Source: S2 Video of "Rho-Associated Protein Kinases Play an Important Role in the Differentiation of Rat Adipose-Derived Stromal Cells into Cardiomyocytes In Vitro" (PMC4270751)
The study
The authors isolate stromal vascular cells from the subcutaneous fat of 18-day-old male Sprague Dawley rats, plate them in a semisolid methylcellulose medium (MethoCult GF M3534), and ask whether they can become working heart muscle cells. They also test the role of Rho-associated kinases (ROCKs) with an inhibitor, Y-27632, and siRNAs.

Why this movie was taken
It is part of the basic description of the cultures over time, here at day 16 after plating. It is a single greyscale transmitted-light view of living cells with no fluorescent marker; the paper says cultures were observed under an inverted phase-contrast microscope. The dark corners are outside the circular field of view. The caption names no treatment; the movie is cited in the description of the basic culture, so probably no inhibitor, but this is not stated. Frame interval, real duration and scale are not given; many frames are repeats (about 366 distinct of 1097).

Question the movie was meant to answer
At day 16, do any cells in the field move or change shape by themselves, and if so which ones, how strongly and with what timing?

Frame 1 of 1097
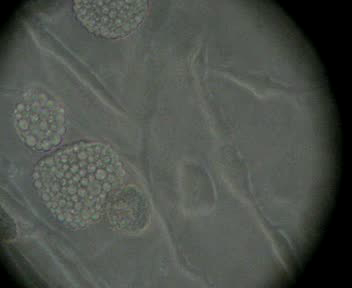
This culture, grown from the stromal vascular fraction of young rat fat, holds mixed descendants of that tissue after 16 days. Several large rounded cells are packed with refractile droplets, most likely lipid, which suggests adipocytes or preadipocytes still storing fat in many small droplets. A smaller, finely granular cell abuts the largest of them; its identity is unclear. Between them lie long, flat, spindle-shaped cells, some with angled or branching processes, including one near the edge of the field. These could be fibroblast-like stroma, smooth-muscle-like cells or early cardiomyocyte-like cells, and without a marker their outlines cannot decide.

In heart muscle, spontaneous depolarisation raises cytosolic calcium, myosin pulls on sarcomeric actin, and the cell shortens and relaxes rhythmically; gap junctions can synchronise neighbours. In many non-muscle cells, ROCK instead sustains slower actomyosin tension, partly by keeping myosin light chain phosphorylated, which is why the study tests its inhibition.

The movie asks whether any cell here contracts on its own. Repeated, brief shortening confined to particular cells would point to a muscle-like pacemaker, whereas slow crawling or whole-field drift would not. A single frame shows the cells' form but not whether any is contracting, so this is the positional reference.

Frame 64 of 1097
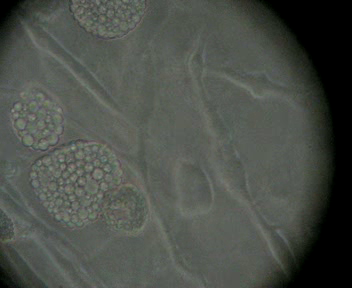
Three separate cells are already contracting by themselves, each with its own timing. The straight spindle cell, between the smaller fat-laden cell and the one cut off by the frame, beats four times (near frames 3, 23, 41 and 59): its two ends draw together, its middle bows sideways, and it springs back. The long cell that borders the largest fat-laden cell and its granular neighbour beats twice (5 and 31). The long spindle cell beside the branched cell beats twice (27 and 51), its looped end sliding toward its own centre. Each beat is small and is over within four to six frames, leaving the resting outline unchanged, so the field looks still when only its first and last frames are compared.

Abrupt shortening, full recovery and repetition fit a muscle-like twitch, probably driven by calcium and actomyosin, and are too fast for crawling. The fat-laden cells look like passengers: when the bordering cell beats, the smaller one is jerked toward the largest one with its droplets in place. The whole view also drifts slowly, but a drift cannot move one cell and spare its neighbours. The branched cell's kink stays put apart from a tug on its inner process when its looped neighbour beats.

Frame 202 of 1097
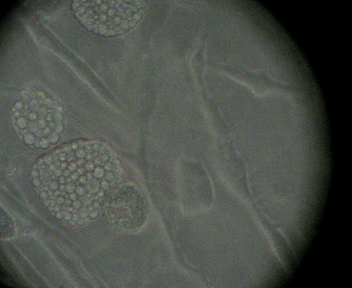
The same three cells keep beating, at different rates. The straight spindle cell beats seven times, with 14 to 28 frames between beats; the cell bordering the largest fat-laden cell beats three times (near frames 69, 121 and 157); the long spindle cell beats four times (75, 129, 141 and 175). Their beats mostly fall at different moments, so each cell probably has its own pacemaker activity and they are not one electrically coupled sheet. In other rat adipose stromal cultures, too, beating began in individual cells independently before it became concurrent (PMC5290532).

Each cell pulls on what touches it. At every beat of the bordering cell, the smaller fat-laden cell jumps toward the largest one and returns, with its droplets keeping their arrangement, which suggests that storage cells are being moved passively. When the looped end of the long spindle cell slides inward, the inner process of the branched cell follows it. The branched cell's kink barely moves, so the branched cell is probably dragged and need not contract itself. At the end of the interval the straight spindle cell is relaxing from a beat.

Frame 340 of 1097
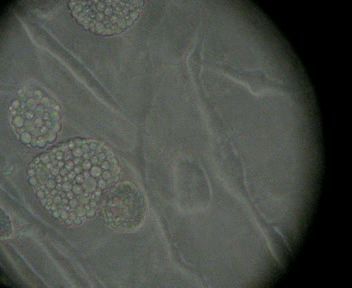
All three contracting cells beat steadily, and their timing shows that they run separately. Near frame 210 they fire almost together, then fall out of step: the straight spindle cell beats again at about 227, the long spindle cell at 233 and the cell bordering the largest fat-laden cell at 243. The long spindle cell is now the most regular, with beats about every 24 frames from 209 to 307 and one early beat at 321. The straight spindle cell beats seven times and the bordering cell five times, some of its beats visibly weaker.

A weaker beat leaves the smaller fat-laden cell less displaced, so the movement of that cell reports the bordering cell's pull. Unequal beats could reflect incomplete recovery of calcium stores when one beat follows another closely, but this is a guess.

The branched cell's inner process keeps following its looped neighbour. Its kink lies slightly closer to its inner end at the close, without an independent repeated movement, so this is probably focus or passive tension. Every contracting cell recovers its resting length, which fits twitching against firm adhesions and argues against lasting retraction.

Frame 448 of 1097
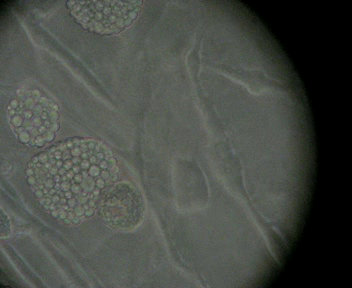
The contracting cells change rhythm independently. The long spindle cell falls nearly silent after its last beat, with only a faint tug on its looped end near frame 363, and resumes full beats near 391, 419 and 443. The other two carry on meanwhile, so the pause belongs to that cell and is not a view or medium change affecting the whole field. Intermittent automaticity of this kind is plausible in an immature muscle-like cell whose membrane or calcium stores only sometimes reach threshold, though nothing here reports voltage or calcium.

The straight spindle cell beats five times and the cell bordering the largest fat-laden cell four times. Those four (near 351, 379, 399 and 429) each come within about four frames of a straight-spindle beat and usually just before it. This could be brief coupling through contact or a mechanical tug, but the straight spindle cell also beats between them, and two similar rates can drift into step by chance.

The smaller fat-laden cell again jumps with each beat of the bordering cell, keeping its droplets in place. The branched cell's kink looks rounder but does not beat by itself.

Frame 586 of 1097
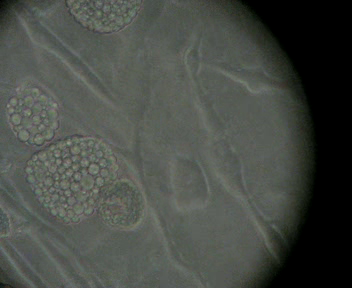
Beating continues in all three cells, and this moment catches one in action: the straight spindle cell is contracted, its ends drawn together. It beats eight times in the interval, the most regular of the three. The cell bordering the largest fat-laden cell beats five times (near frames 463, 483, 511, 531 and 563), carrying the smaller fat-laden cell with it each time. The apparent alignment between these two seen earlier has gone, so any coupling between them is weak or absent.

The long spindle cell beats four times between 457 and 507, then makes only faint movements near 531 and 553 before a full beat near 579. Its looped end slides inward while the part beyond its centre moves slightly the other way, so both halves converge: this is shortening, by roughly 2% of its length, and not a shared shift. Its outer end and side process hardly follow, which suggests that adhesion there holds firmly and takes up the pull.

Full beats mixed with faint ones could mean that calcium release sometimes fails to spread through the whole cell. The branched cell keeps its kink and is tugged only where its inner process meets the looped end.

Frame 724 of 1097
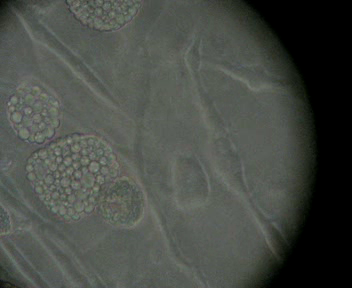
The three cells keep beating on separate schedules. The straight spindle cell beats seven times, three of them (near frames 663, 673 and 693) clearly weaker and crowded close together. Weaker beats after short intervals would fit calcium stores that have not refilled, as happens in heart muscle, though calcium is not imaged here. The long spindle cell has recovered from its pause and beats six times, at intervals of 12 to 26 frames. The cell bordering the largest fat-laden cell slows to four beats (609, 661, 693 and 723) and is relaxing at the end.

This explains the branched cell's changing kink better than contraction of its own. Its inner process is pulled toward the long spindle cell's centre whenever that neighbour beats, and the looped end narrows in the same movement. The branched cell shows no repeated movement outside those beats. It could still be alive and tense, or even a quiescent myocyte, but here it mainly records its neighbour's pull.

The fat-laden cells' small shifts likewise follow the bordering cell: its beats press the smaller one toward the largest, then let both recoil.

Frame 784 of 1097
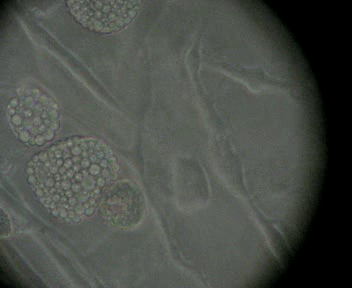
The cells differ most in this interval: one pauses while another speeds on. The cell bordering the largest fat-laden cell makes no further beat after relaxing at the start, and the smaller fat-laden cell accordingly stays still. The straight spindle cell beats four times (near frames 731, 755, 765 and 779), and the long spindle cell twice (749 and 779). One cell's rhythm can thus stop without stopping the others, strong evidence that no shared pacemaker is driving them all.

The long spindle cell's movement is real contraction: its looped end slides toward its centre and returns, pulling the branched cell's inner process along. The changing texture of its centre is less reliable, because focus and compression also alter fine granules, so I would not read nuclear tipping from it.

From about frame 779 the whole view also starts to slide. All cells share that steady displacement, whereas the two beats near 779 reverse within a few frames in only two cells. The fat-laden cells keep their droplet arrangement and show no pull of their own.

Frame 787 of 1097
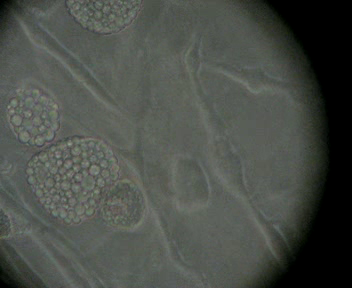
No cell beats during these three frames. The straight spindle cell and the long spindle cell have already relaxed from their last beats, and the cell bordering the largest fat-laden cell is still in its long pause, so this is a brief rest that all three happen to share. Their outlines at rest are those seen between earlier beats: the long spindle cell keeps its length, looped end and flanks, which fits elastic recoil to a resting length set by the adhesions.

The whole view is sliding, and the small displacements of the branched cell's kink and the fat-laden cells belong mainly to that. The fading spot at the long spindle cell's centre is therefore more likely changed focus or compression than relaxation, which was over before this interval began.

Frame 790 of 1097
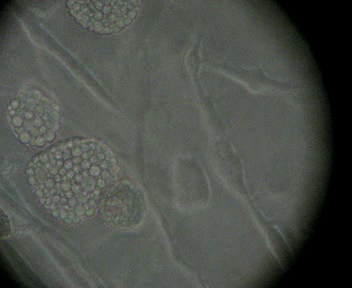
The cell bordering the largest fat-laden cell contracts again, ending a pause of about 65 frames. Between frames 787 and 789 the smaller fat-laden cell is jerked toward the largest one, and the tapered outer part of the bordering cell moves as its two halves converge; both are still displaced as this interval closes. The strand and the fat-laden cell move within about one sampled image of each other, as expected if one contracting cell pulls directly on whatever adheres to it.

A full-sized beat after so long a gap suggests that the contractile machinery was ready throughout and that the trigger had failed. That would point to irregular pacemaking, probably at the membrane or in calcium release, although neither is visible here.

The straight spindle cell, the long spindle cell and the branched cell stay at rest, so the beat does not spread to them. The branched cell's smoother kink and sharper border are probably a focus effect of the view shift still under way.

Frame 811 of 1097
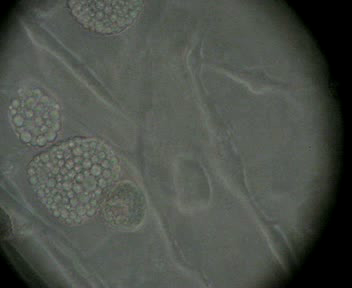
The contracting cells fire one after another. The cell bordering the largest fat-laden cell relaxes first, letting the smaller fat-laden cell recoil by about frame 793. The straight spindle cell then beats near 797 and the long spindle cell near 803. This sequence need not be a wave: over longer stretches the order and gaps keep changing, as expected for separate pacemakers.

The long spindle cell's beat is visible as a slide of its looped end toward its centre, with the branched cell's inner process dragged along. The move reverses within a few frames and the outer end and side process hardly follow, so adhesion probably makes the twitch nearly isometric there. The change of texture at its centre lasts beyond the beat and is better explained by the focus change that came with the recent view shift.

More of the long spindle cell's outer end is exposed because the field margin moved, so this is not elongation.

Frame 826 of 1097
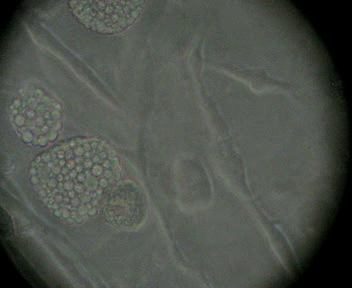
One contraction is clear in this interval: the straight spindle cell draws its ends together near frame 813 and has relaxed a few frames later. The cell bordering the largest fat-laden cell and the long spindle cell rest, so the smaller fat-laden cell and the branched cell's inner process also stay still. That pairing supports the passive reading: each follower moves only when the cell attached to it contracts.

The long spindle cell's centre changes from smooth to beaded and granular, but the flat, angular cell and the fat droplets gain crisper detail too. Texture altering in unconnected cells at once points to focus or compression. Since its looped end does not slide inward, this textural change is not a beat.

Between beats each cell returns to its former outline, probably because its adhesions and elastic cytoskeleton reset its length.

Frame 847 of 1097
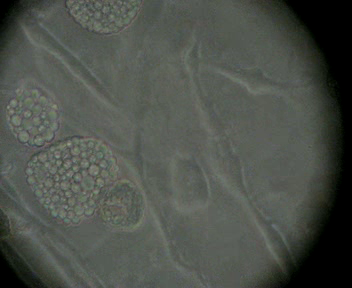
All three contracting cells fire almost together near the start of this interval: the straight spindle cell and the long spindle cell near frame 827, the cell bordering the largest fat-laden cell near 829. The straight spindle cell beats again near 845 and is still partly shortened at the end, when the long spindle cell's looped end is just starting to move. The synchrony does not hold, so it is probably a chance alignment of unequal rhythms; coupled heart-muscle cells would be expected to stay in step.

Because the three pull in different directions at once, the smaller fat-laden cell is jerked toward the largest and the branched cell's inner process slides toward the long spindle cell in the same few frames. The more angular body of the branched cell lasts longer than any beat, so focus is a better explanation than a twitch of its own. The joint fading of texture in the long spindle cell and the flat, angular cell has the same likely cause.

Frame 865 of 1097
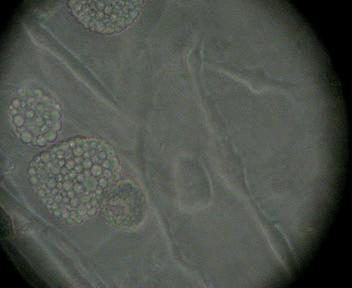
Activity is sparse here: the long spindle cell makes one beat, peaking near frame 849, while the straight spindle cell finishes relaxing and then rests, and the cell bordering the largest fat-laden cell stays silent. The looped end slides inward, rounds up and returns, with the branched cell's inner process following. Its side process stays almost fixed, so most of the visible movement is at the looped end, which suggests looser attachment there.

The small displacement of the looped end relative to the fat-laden cells after that is shared by other thin cells and is probably an effect of the moved view. The branched cell keeps its kink and opposing peak after its neighbour has relaxed, so that angular form is not a held contraction.

The straight spindle cell's rest is long for a cell that usually beats about every 18 frames. Its pacing is therefore irregular as well, only less so than that of its neighbours.

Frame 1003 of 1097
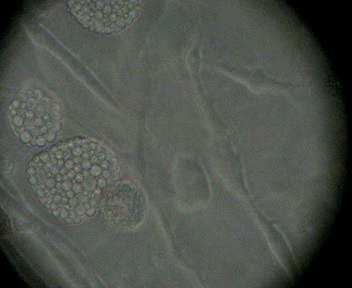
Beating continues in all three cells throughout this long interval, each to its own timing. The straight spindle cell beats seven times after a rest of about 30 frames. The cell bordering the largest fat-laden cell beats near frames 877, 905, 949 and 977, and is contracted again at the end, holding the smaller fat-laden cell drawn toward the largest. The long spindle cell beats six times (near 873, 885, 907, 921, 953 and 993). Their orders keep changing, so no cell acts as leader for the group.

Each beat still ends in recovery of the resting outline, which indicates that the adhesions withstand repeated pulling. The long spindle cell's looped end moves more than its side process because the two ends are held unequally, and the branched cell's inner process repeatedly rides with it.

The kink's slower broadening and sharpening does not follow these beats and is probably focus. The fat-laden cells move only as passengers. Rhythmic, cell-autonomous twitching of this kind supports a muscle-like identity, cardiac or skeletal; other adipose stromal cultures have produced cells with mixed traits of both (PMC4206990).

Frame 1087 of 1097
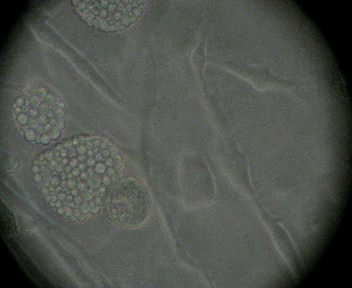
The three cells are still beating as the movie nears its end. The straight spindle cell beats near frames 1007, 1023, 1053 and 1085; the cell bordering the largest fat-laden cell relaxes at the start and then beats near 1033, 1057 and 1085; the long spindle cell beats near 1013, 1041 and 1069. The long spindle cell has settled into gaps of about 28 frames, while the straight spindle cell has gaps of 16 to 32. Different gaps in cells sharing the same dish again point to separate pacemakers.

The last beats of the straight spindle cell and the bordering cell fall together, just as the whole view begins to slide. The slide moves every cell steadily in one direction, whereas the beats add a brief extra movement that reverses, so the two can be told apart.

The branched cell's inner process follows the long spindle cell's beats; its wavering kink does not keep that timing. The lipid droplets keep their arrangement although the smaller fat-laden cell is repeatedly jerked, which fits a passively carried cell.

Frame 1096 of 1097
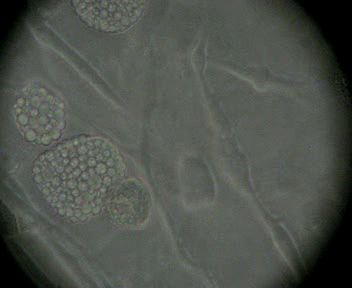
The straight spindle cell and the cell bordering the largest fat-laden cell finish relaxing as the movie ends, and no new beat can be recognised in these last frames. So short a rest is normal for these cells. The view is still sliding, which makes a very weak movement harder to exclude. The changing granules of the long spindle cell and its granular-looking neighbours fit focus or compression better than contraction.

Over the whole movie, three cells twitched repeatedly, each by itself and on its own schedule: the straight spindle cell most often, the long spindle cell with pauses, and the bordering cell least often. The smaller fat-laden cell and the branched cell's inner process moved with the contracting cell attached to them. They therefore behaved as passengers, and the branched cell showed no beat of its own.

Such spontaneous, reversible shortening shows that muscle-like cells are present at day 16. It does not show whether they are cardiac: skeletal myotubes can also twitch. Sarcomere and troponin staining, calcium imaging, and removal of extracellular calcium, which stopped beating in comparable mouse cultures (PMC4206990), would help to decide.

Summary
This day-16 culture holds rounded cells packed with refractile droplets, probably lipid, and flat, elongated, attached cells. Three of the elongated cells contract by themselves. The straight spindle cell lies between the smaller fat-laden cell and the one cut off by the frame. The bordering cell runs along the largest fat-laden cell and its granular neighbour, and the long spindle cell lies beside the branched cell. In each, the two halves draw together and recoil within four to six frames, which fits a muscle-like twitch, probably driven by calcium and actomyosin.

All three beat from the first frames to the last. The long spindle cell nearly stopped between frames 321 and 391 and again between 507 and 579; the bordering cell paused from 723 to 789. Beats coincided near 210 and 827–829 but soon fell out of step. The view slid near 779–795 and after 1081, moving all cells together. Between beats every cell regained its resting length, probably because adhesions and an elastic cytoskeleton reset it.

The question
Yes: cells move by themselves, and three do so repeatedly. Sampling every second frame, the straight spindle cell beat about 57 times, typically every 18 frames (range 10–32). The long spindle cell beat about 40 times, typically every 24 (12–72), plus some faint beats. The bordering cell beat about 33 times, typically every 30 (18–66). Real rates cannot be given because the frame interval is unknown. Shortening is small, about 3% in the straight spindle cell and 1–2% in the other two, with sideways bowing in the straight one.

Beats of different cells coincided no more often than expected by chance, so no shared rhythm or leader was found. The smaller fat-laden cell was jerked toward the largest one with every beat of the bordering cell, its droplets in place. The branched cell's inner process followed the long spindle cell, while its kink showed no beat of its own. These look like passive movements. Empty background showed no such beats. No marker shows whether the beating cells are cardiac, skeletal or mixed.

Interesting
1. Three beating cells share one small field yet keep separate rhythms. They may lack gap junctions with each other, or be coupled too weakly to entrain. In comparable rat cultures, beating began independently in single cells and became concurrent after fusion (PMC5290532). The independence is clear; its cause is not. Test with connexin-43 staining, dye transfer and calcium imaging of all three cells, then follow them for days to see whether contact brings synchrony.

2. Beats vary: the long spindle cell mixes full beats, faint ones and pauses, and the bordering cell's first beat after its long pause is full-sized. The trigger may fail at the membrane, or calcium release may not always spread. The variation is clear; the mechanism is a guess. Test with fast calcium and voltage imaging, caffeine to probe the stores, and pacing at fixed intervals.

3. The bordering cell drags a fat-laden cell at every beat without rearranging its droplets. It may adhere to that cell directly or pull through shared matrix. The timing is clear, the attachment is not. Test with N-cadherin and integrin staining, cutting the contact with a laser, and measuring traction on a soft gel. ROCK inhibition during this would show whether steady tension affects how far the pull reaches.

